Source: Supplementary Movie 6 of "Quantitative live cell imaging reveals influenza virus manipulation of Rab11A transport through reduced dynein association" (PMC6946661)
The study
The authors use fast dual-view light-sheet microscopy (diSPIM) to track, in 3D, the host protein Rab11A and influenza viral ribonucleoproteins (vRNPs: viral RNA with nucleoprotein and polymerase) in live A549 human lung epithelial cells, and test how drugs against the cytoskeleton and viral infection affect movement.

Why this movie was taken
It is the vehicle control for the cytoskeletal drug experiments. A549 cells were infected at MOI 1 with pandemic H1N1 influenza carrying a GFP-tagged polymerase subunit (PA::GFP, shown in grey), used as a surrogate for vRNPs. DMSO was added 4 h post infection (HPI); imaging was at 16 h, 37 °C. Single-colour volumes were taken about 0.7 s apart; the printed clock runs from 0 to about 417 s. Scale bar 5 µm. Overlays appear in the late frames: blue surfaces mark the nucleus (labelled; signal inside is excluded from tracking), red balls probably mark detected spots, and coloured lines are tracks (labelled > 2 µm), probably coloured by time from blue (early) to red (late), as in another movie of the paper.

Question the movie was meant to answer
How do PA::GFP spots outside the nucleus behave over several minutes in infected cells given only the drug vehicle?

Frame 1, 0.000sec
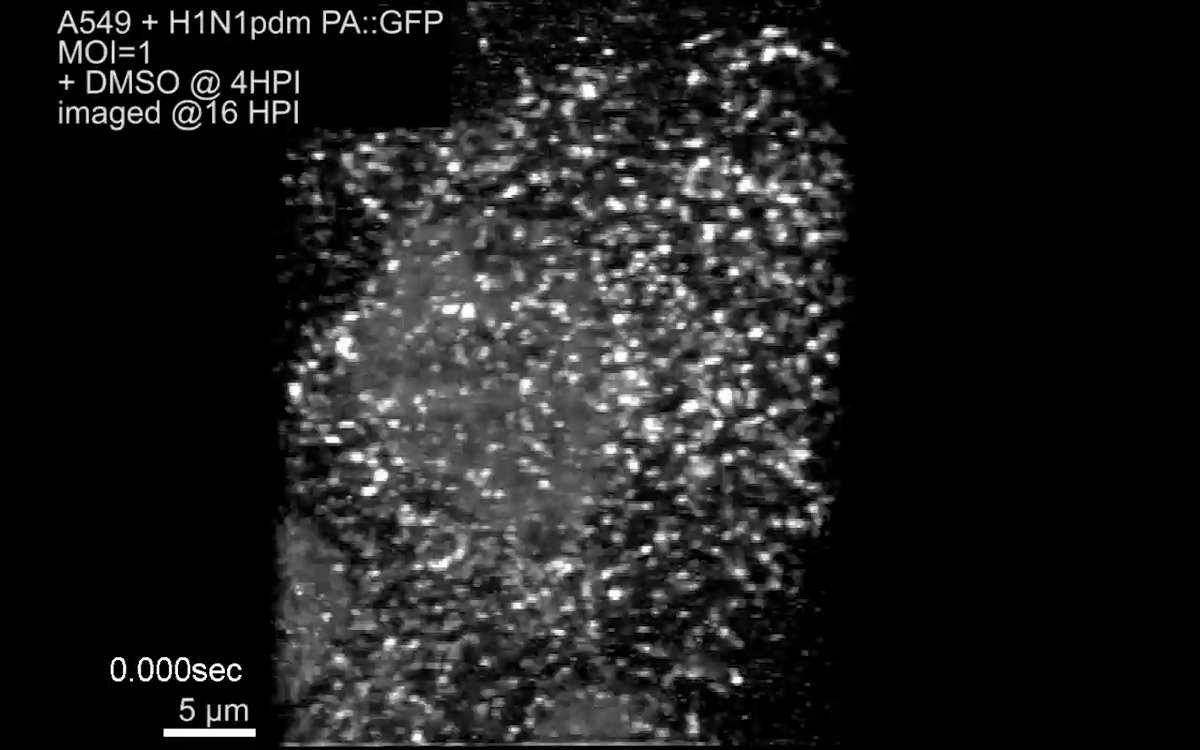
These A549 lung cells are in the late, export-and-assembly stage of influenza infection, with viral cargo already loaded throughout the cytoplasm. Influenza copies its eight RNA segments in the nucleus, where polymerase (PA, PB1, PB2) and nucleoprotein package each one as a vRNP. From other work, exported vRNPs engage Rab11A on recycling-endosome-related membranes, through the PB2 subunit, and travel toward the plasma membrane. Segments probably gather into sets of eight along the way. Microtubule motors, actin and myosin, or passive drift in crowded cytoplasm could all move them, and the drug experiments try to separate these. DMSO shows the baseline.

At 16 h, PA::GFP occupies two pools. A smooth haze fills the large central nucleus, and similar haze at the lower edges probably marks neighbouring nuclei; this fits newly imported polymerase and vRNPs not yet exported. Outside, hundreds of discrete puncta crowd the cytoplasm out to the periphery, so export is well established. Their unequal brightness, with a few curved or ring-like forms, suggests that many hold several vRNPs clustered on membranes, though GFP cannot distinguish vRNPs from free PA. Puncta overlying the nucleus probably lie in cytoplasm above or below it. One frame cannot show motion.

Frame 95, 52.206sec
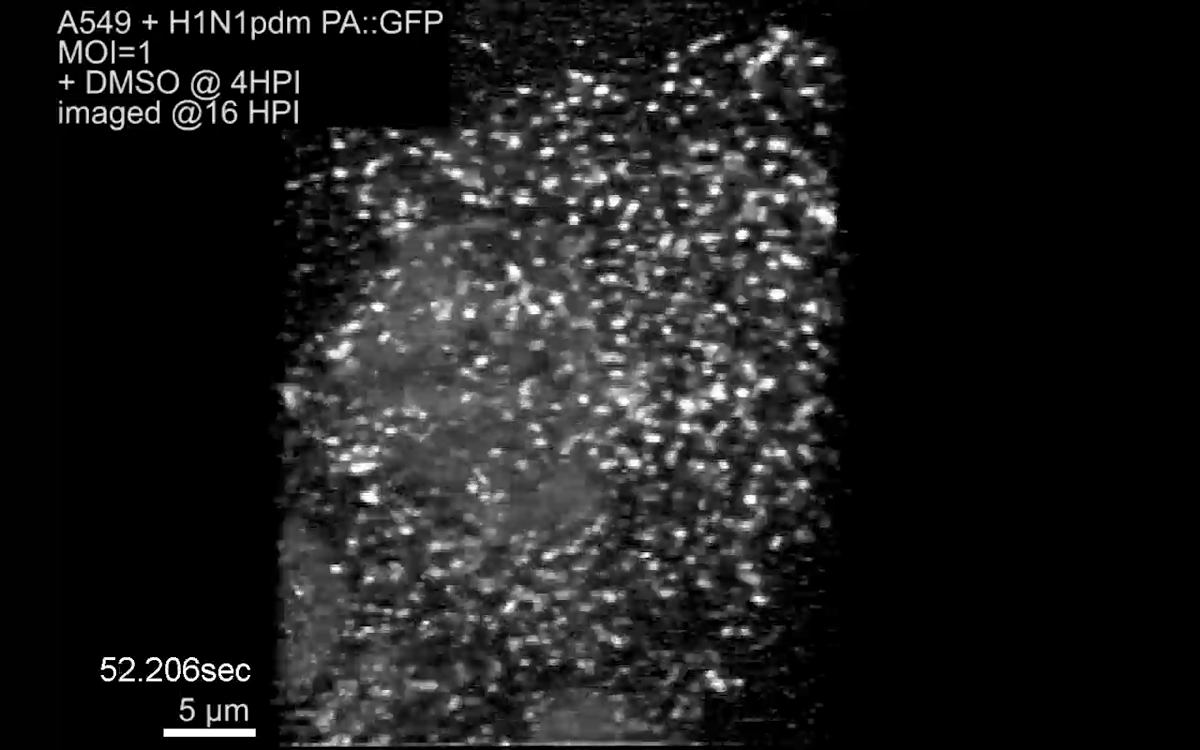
The infected cell runs two kinds of vRNP traffic at once: carriers in the outer cytoplasm toward the far corner rearrange within seconds, while many beside and over the nucleus hold their places. Beside the nucleus, about half of the bright PA::GFP puncta still have a punctum within 0.25 µm after 9 s; toward the far corner only about a quarter do, when about 15% would by chance. Motor-driven runs on microtubules, or jostling by active cytoplasm, could drive the fast population. The slow one could be tethered, crowded, or off the microtubules.

Despite the turnover, the cytoplasm stays densely filled, with no clear net drift toward the cell edge or collapse around the nucleus. The nuclear haze also persists, as expected if import and export change this pool over much longer than a minute.

The ring-like form beyond the nucleus is gone within about 3 s. Close by, from about 8 to 15 s, a curved chain some 3 µm long gathers and bends before parting into separate bright puncta. Some curves are therefore probably real assemblies of carriers or membrane, not chance alignments.

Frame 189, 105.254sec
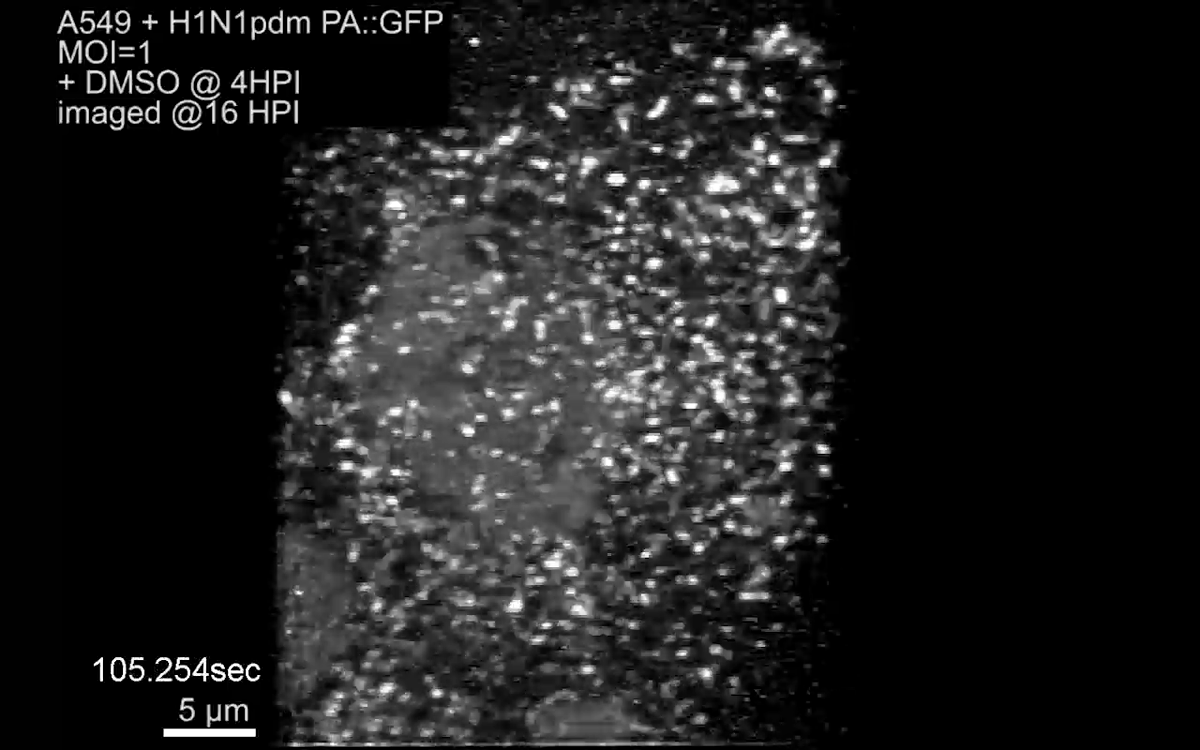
The cell keeps its vRNP carriers in a shifting steady state: PA::GFP puncta in the outer cytoplasm keep changing neighbours, but over these 53 s the infected cytoplasm neither empties nor polarises. The population still fills the cytoplasm beside the nucleus out to the edge, so any outward and inward movements roughly balance, or much of the motion is local wandering.

Two places persist in different ways. Beside the nucleus the same positions stay occupied, with about 70% of bright puncta still matched within 0.25 µm after 9 s, so carriers there are probably held. At the far corner a bright group remains throughout, yet only about a fifth of its puncta match after 9 s, little better than chance. That site is therefore refilled as fast as it empties, or its members move about within it, rather than holding each carrier still. Nothing here shows budding.

Short rods and larger blobs appear and vanish elsewhere, including over the nucleus. They could be elongated membranes, brief contacts between carriers, or overlap in depth, so I would not call them fusion. The nuclear haze persists, showing no detectable net emptying on this timescale.

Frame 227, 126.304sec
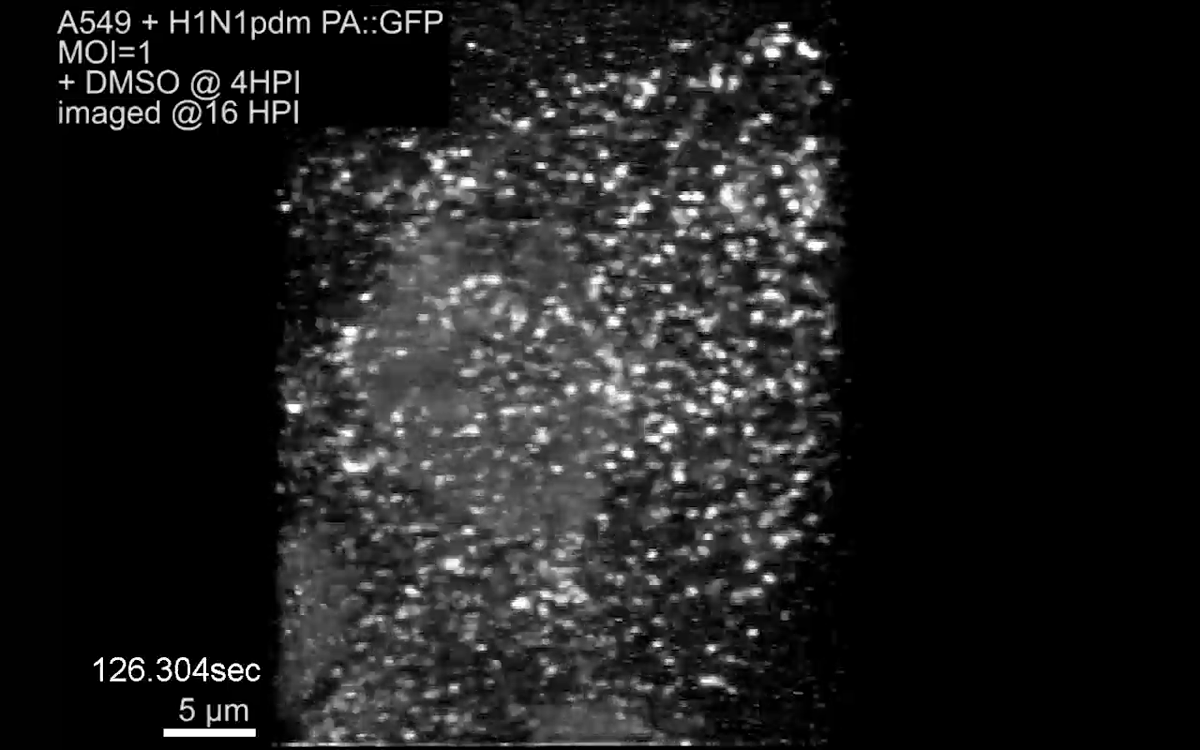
The infected cell mixes its outer vRNP carriers within seconds while holding others in place. Toward the far corner only about half of the bright PA::GFP puncta still match within 0.25 µm after 2 s, and just over a third after 4.5 s. Beside and over the nucleus 70-75% match after 4.5 s. Brief motor-driven runs between pauses could produce the fast exchange, as could active cytoplasmic jostling or movement in depth. No directed run can be followed with confidence here.

One site in the cytoplasm between the nucleus and the far periphery behaves differently: a bright body recurs there within about a micrometre throughout these 21 s. It passes from paired blobs to a ring, to an arc about 2 µm across that holds for some 3 s, then to rods and a compact patch. Such serial change suggests carriers meeting, deforming and parting in one place, although successive visitors remain possible. In other work, PA-GFP-labelled inclusions deform, fuse and split in this way (PMC6456594).

The far-corner group also persists, and the nuclear haze shows no net loss. Puncta overlying the nucleus form an arc over the last few seconds, too briefly to call it a structure.

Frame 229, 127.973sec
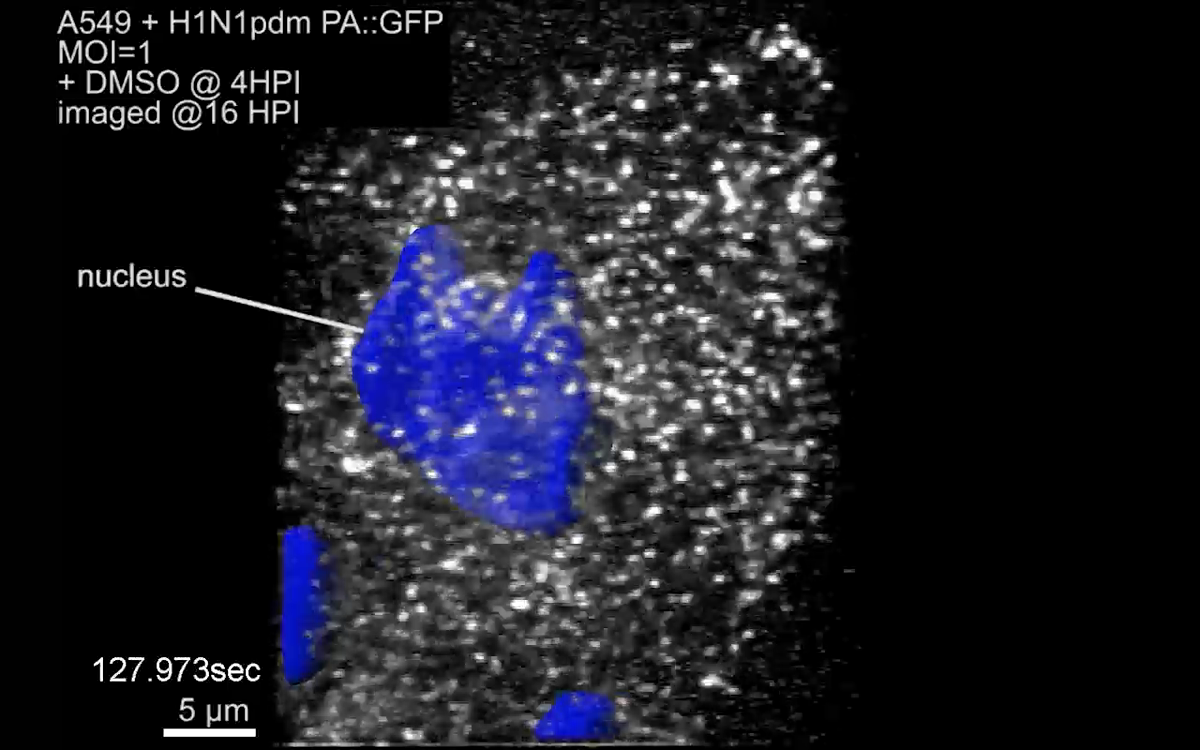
The cell keeps a pocket of vRNP-bearing cytoplasm against an indented nucleus. The surface now drawn around the nuclear haze is notched on one side, and the arc of PA::GFP puncta seen moments ago lies at the base of that notch, still in place after 1.7 s. So I correct myself: at least some puncta I placed above or below the nucleus probably sit beside it, in this indentation. Until now the haze within the recess was about half as bright as over the nuclear body and close to that of the cytoplasm, so the indentation is probably real. In many cells such a recess houses the centrosome and Rab11A recycling endosomes, and exported vRNPs gather near the centrosome early in infection (PMC8136845). It could be a loading or sorting site, but neither marker is present here.

Over this shorter step several bright puncta, including ones flanking the nucleus, stay within a fraction of a micrometre, in keeping with the held population there. The bright cluster toward the periphery persists, now angular. The two smaller surfaces at the cell's lower edges support my reading of neighbouring nuclei.

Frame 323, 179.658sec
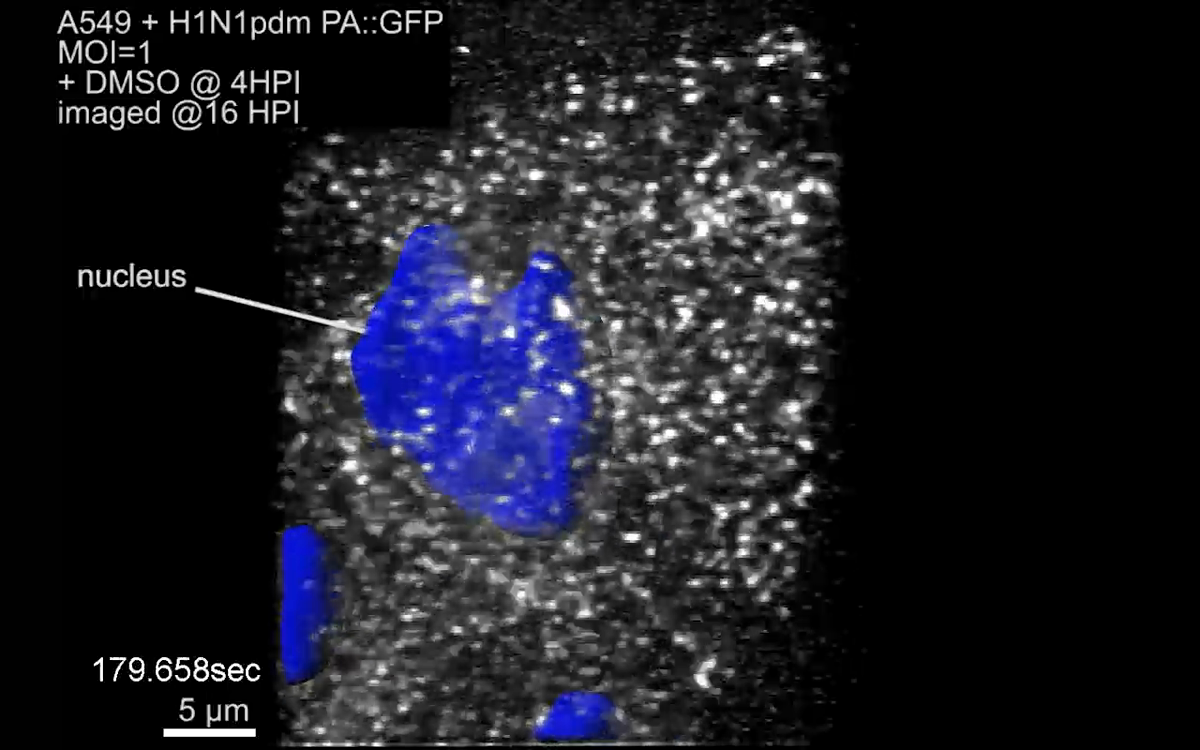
The cell keeps replacing and rearranging the carriers at its gathering sites while the sites themselves largely persist. In the nuclear notch, the arc of PA::GFP puncta has given way to a few compact bright puncta at its base, present from about 148 s onward. That fits a pocket that retains or repeatedly receives vRNP carriers, such as a pericentrosomal recycling compartment, though that identity is still a guess.

Toward the periphery, the angular cluster stretches into a chain, curls, breaks up and becomes less distinct about halfway through, before bright groups form again nearby. This weakens my reading of one lingering, shape-changing body: successive carriers passing through a favoured region now seem at least as likely.

Many puncta on the nuclear flank stay in place, about 70% after 4.5 s, while only about a third do in the outer cytoplasm, so whole-cell movement cannot account for the reshuffling. Puncta over the nuclear body also change only slowly, about half remaining after 9 s; many probably do lie in cytoplasm above or below it, held rather than streaming past. No net outward drift is evident.

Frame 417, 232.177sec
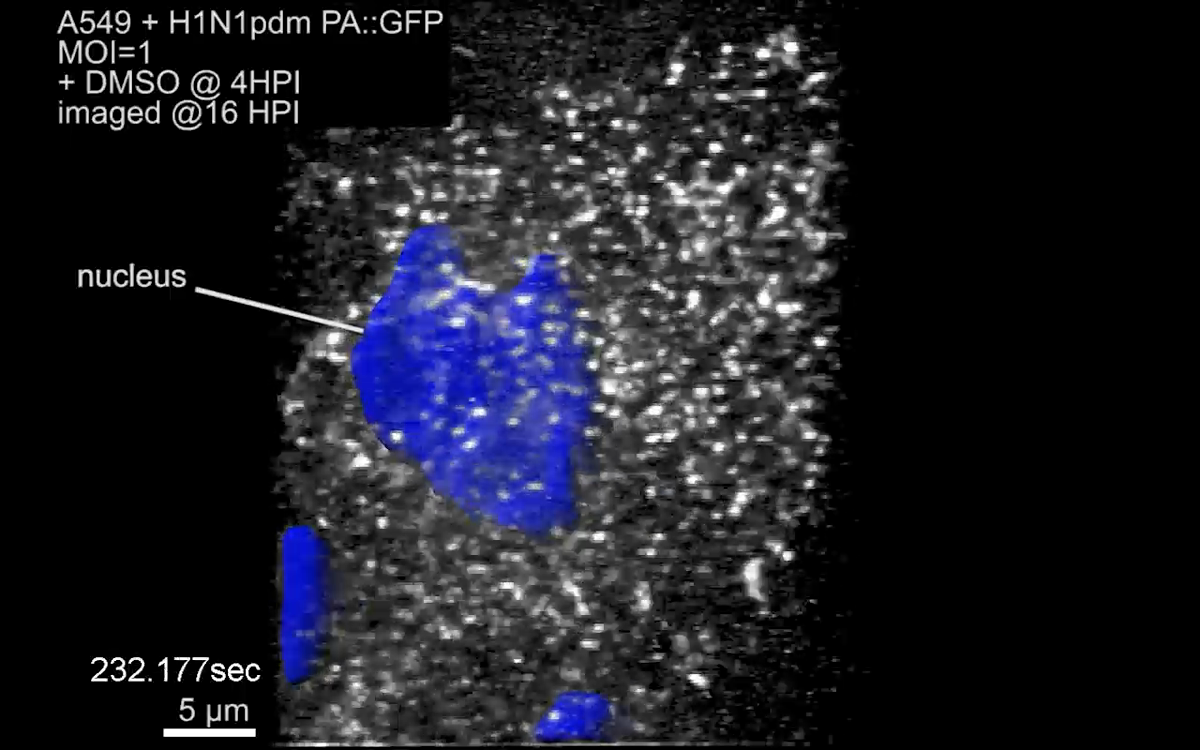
The cell still has a favoured region for vRNP carriers in the cytoplasm toward the periphery, while the carriers within it keep changing. Bright PA::GFP groups recur there over these 52 s, but pass through an angular patch, a streak, compact blobs and finally a loose chain. This fits successive arrivals and departures better than one durable membrane, perhaps where microtubules or endosomal membranes are dense, though thicker cytoplasm could also enrich signal.

The nuclear flank facing that region also stays crowded, and its puncta stay put longer than those farther out. Newly exported vRNPs may contribute, but no punctum can be followed out of the nucleus.

The notch holds fewer and smaller bright puncta late in the interval, so I hold the pericentrosomal idea more loosely.

Near the lower periphery a bright body has formed over the last 20 s. Touching puncta there draw into a compact mass by about 221 s, stretch into a bent chain by 226 s and end as a rod about 2 µm long. Its persistence rules out one fast carrier blurred by movement. Carriers are probably clustering, or filling a flexible membrane, though whether they fuse is not resolved.

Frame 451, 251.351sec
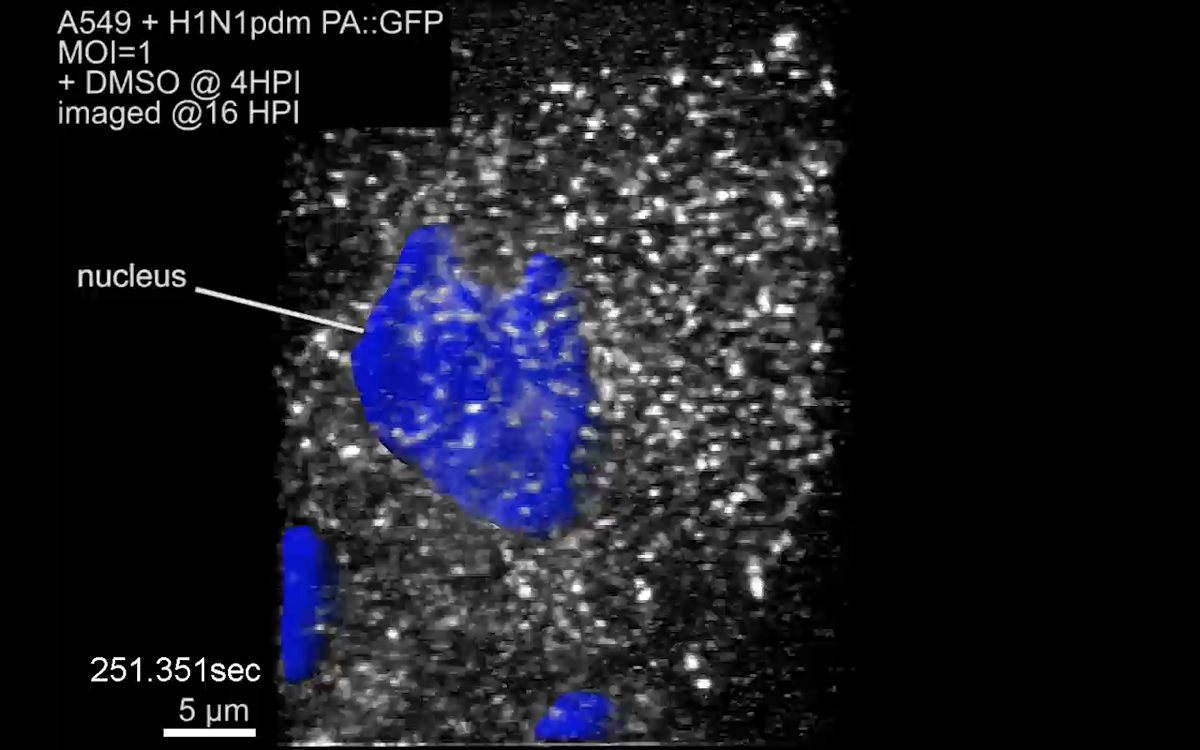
The infected cell seems to hold some vRNP carriers near its edge while those deeper in the cytoplasm keep dispersing and regrouping. The elongated PA::GFP body near the lower periphery stays within about a micrometre for all 19 s. It repeatedly parts into two touching puncta, as at about 234 and 239 s, and closes again into a compact mass, a hook and finally a rod. Several carriers, or a flexible vRNP-bearing membrane, are probably tethered or confined there, perhaps by cortical actin, although replacement by newcomers remains possible. Such parting and closing resembles the fission and fusion described for influenza inclusions (PMC6456594), but overlap in depth could imitate it.

By contrast, the favoured region between nucleus and periphery loses its obvious bright groups and ends as more evenly scattered puncta, as expected if gatherings there are transient. The nuclear flank stays crowded, and about 70% of its bright puncta still match after 4.5 s.

Bright puncta brighten at the notch's base and fade again by the end, so carriers visit or linger there only for seconds. Its identity remains open.

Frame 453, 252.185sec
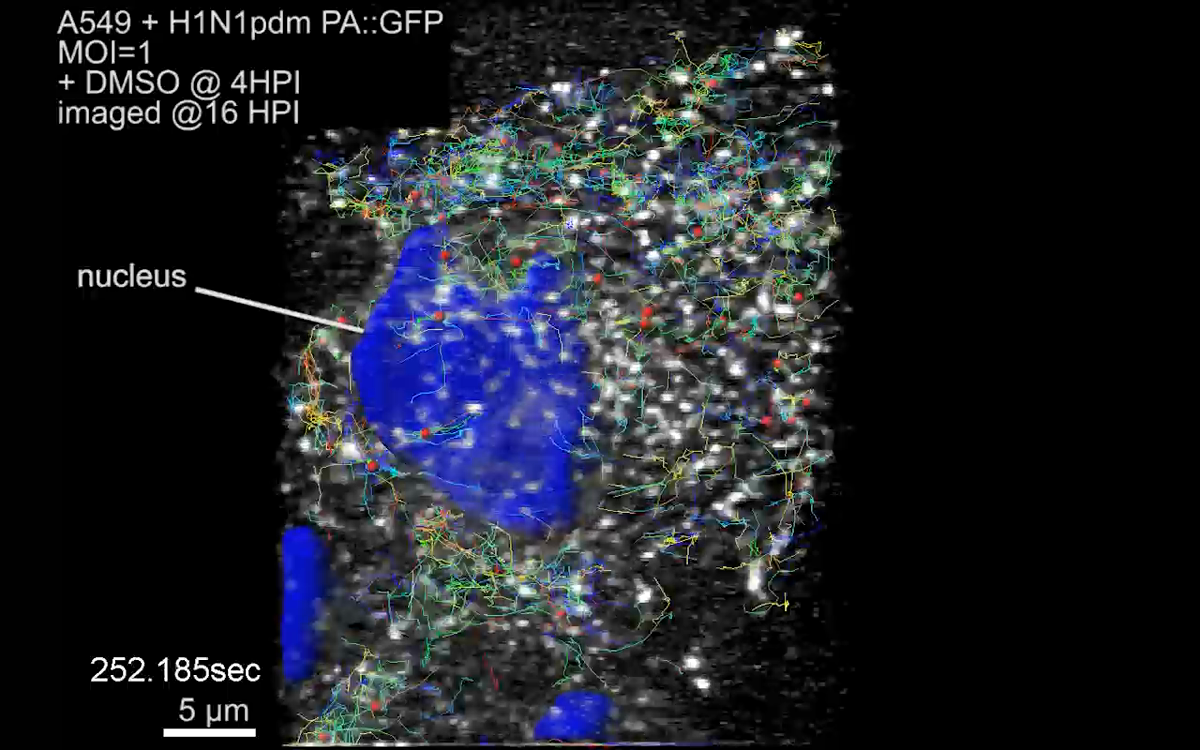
The vRNP carriers seem to combine local wandering with occasional longer directed runs, which tracking now makes visible. Only 0.8 s has passed, and the rod near the lower periphery and the far-corner group stay put; the news is the paths. Paths coded as late are already drawn, so the overlay probably covers the whole recording, including movements still to come.

Many paths are tangled and back-tracking, especially beyond the notch, beneath the nucleus and toward the upper periphery. Those are the places where the puncta themselves have been exchanging fastest. A few paths are smoother, including a curved one several micrometres long in the lower cytoplasm. Microtubule motors that stall or reverse, with passive jostling between runs, could produce this mix, though false links between crowded puncta could also add zigzags. I see no common outward direction, which supports the balanced traffic inferred earlier.

The crowded nuclear flank carries few paths. Its puncta have held their positions better than those in the outer cytoplasm all along, so carriers there probably do move less, and the gap is not only a matter of crowding defeating the links. Paths entering the notch support it being cytoplasm.

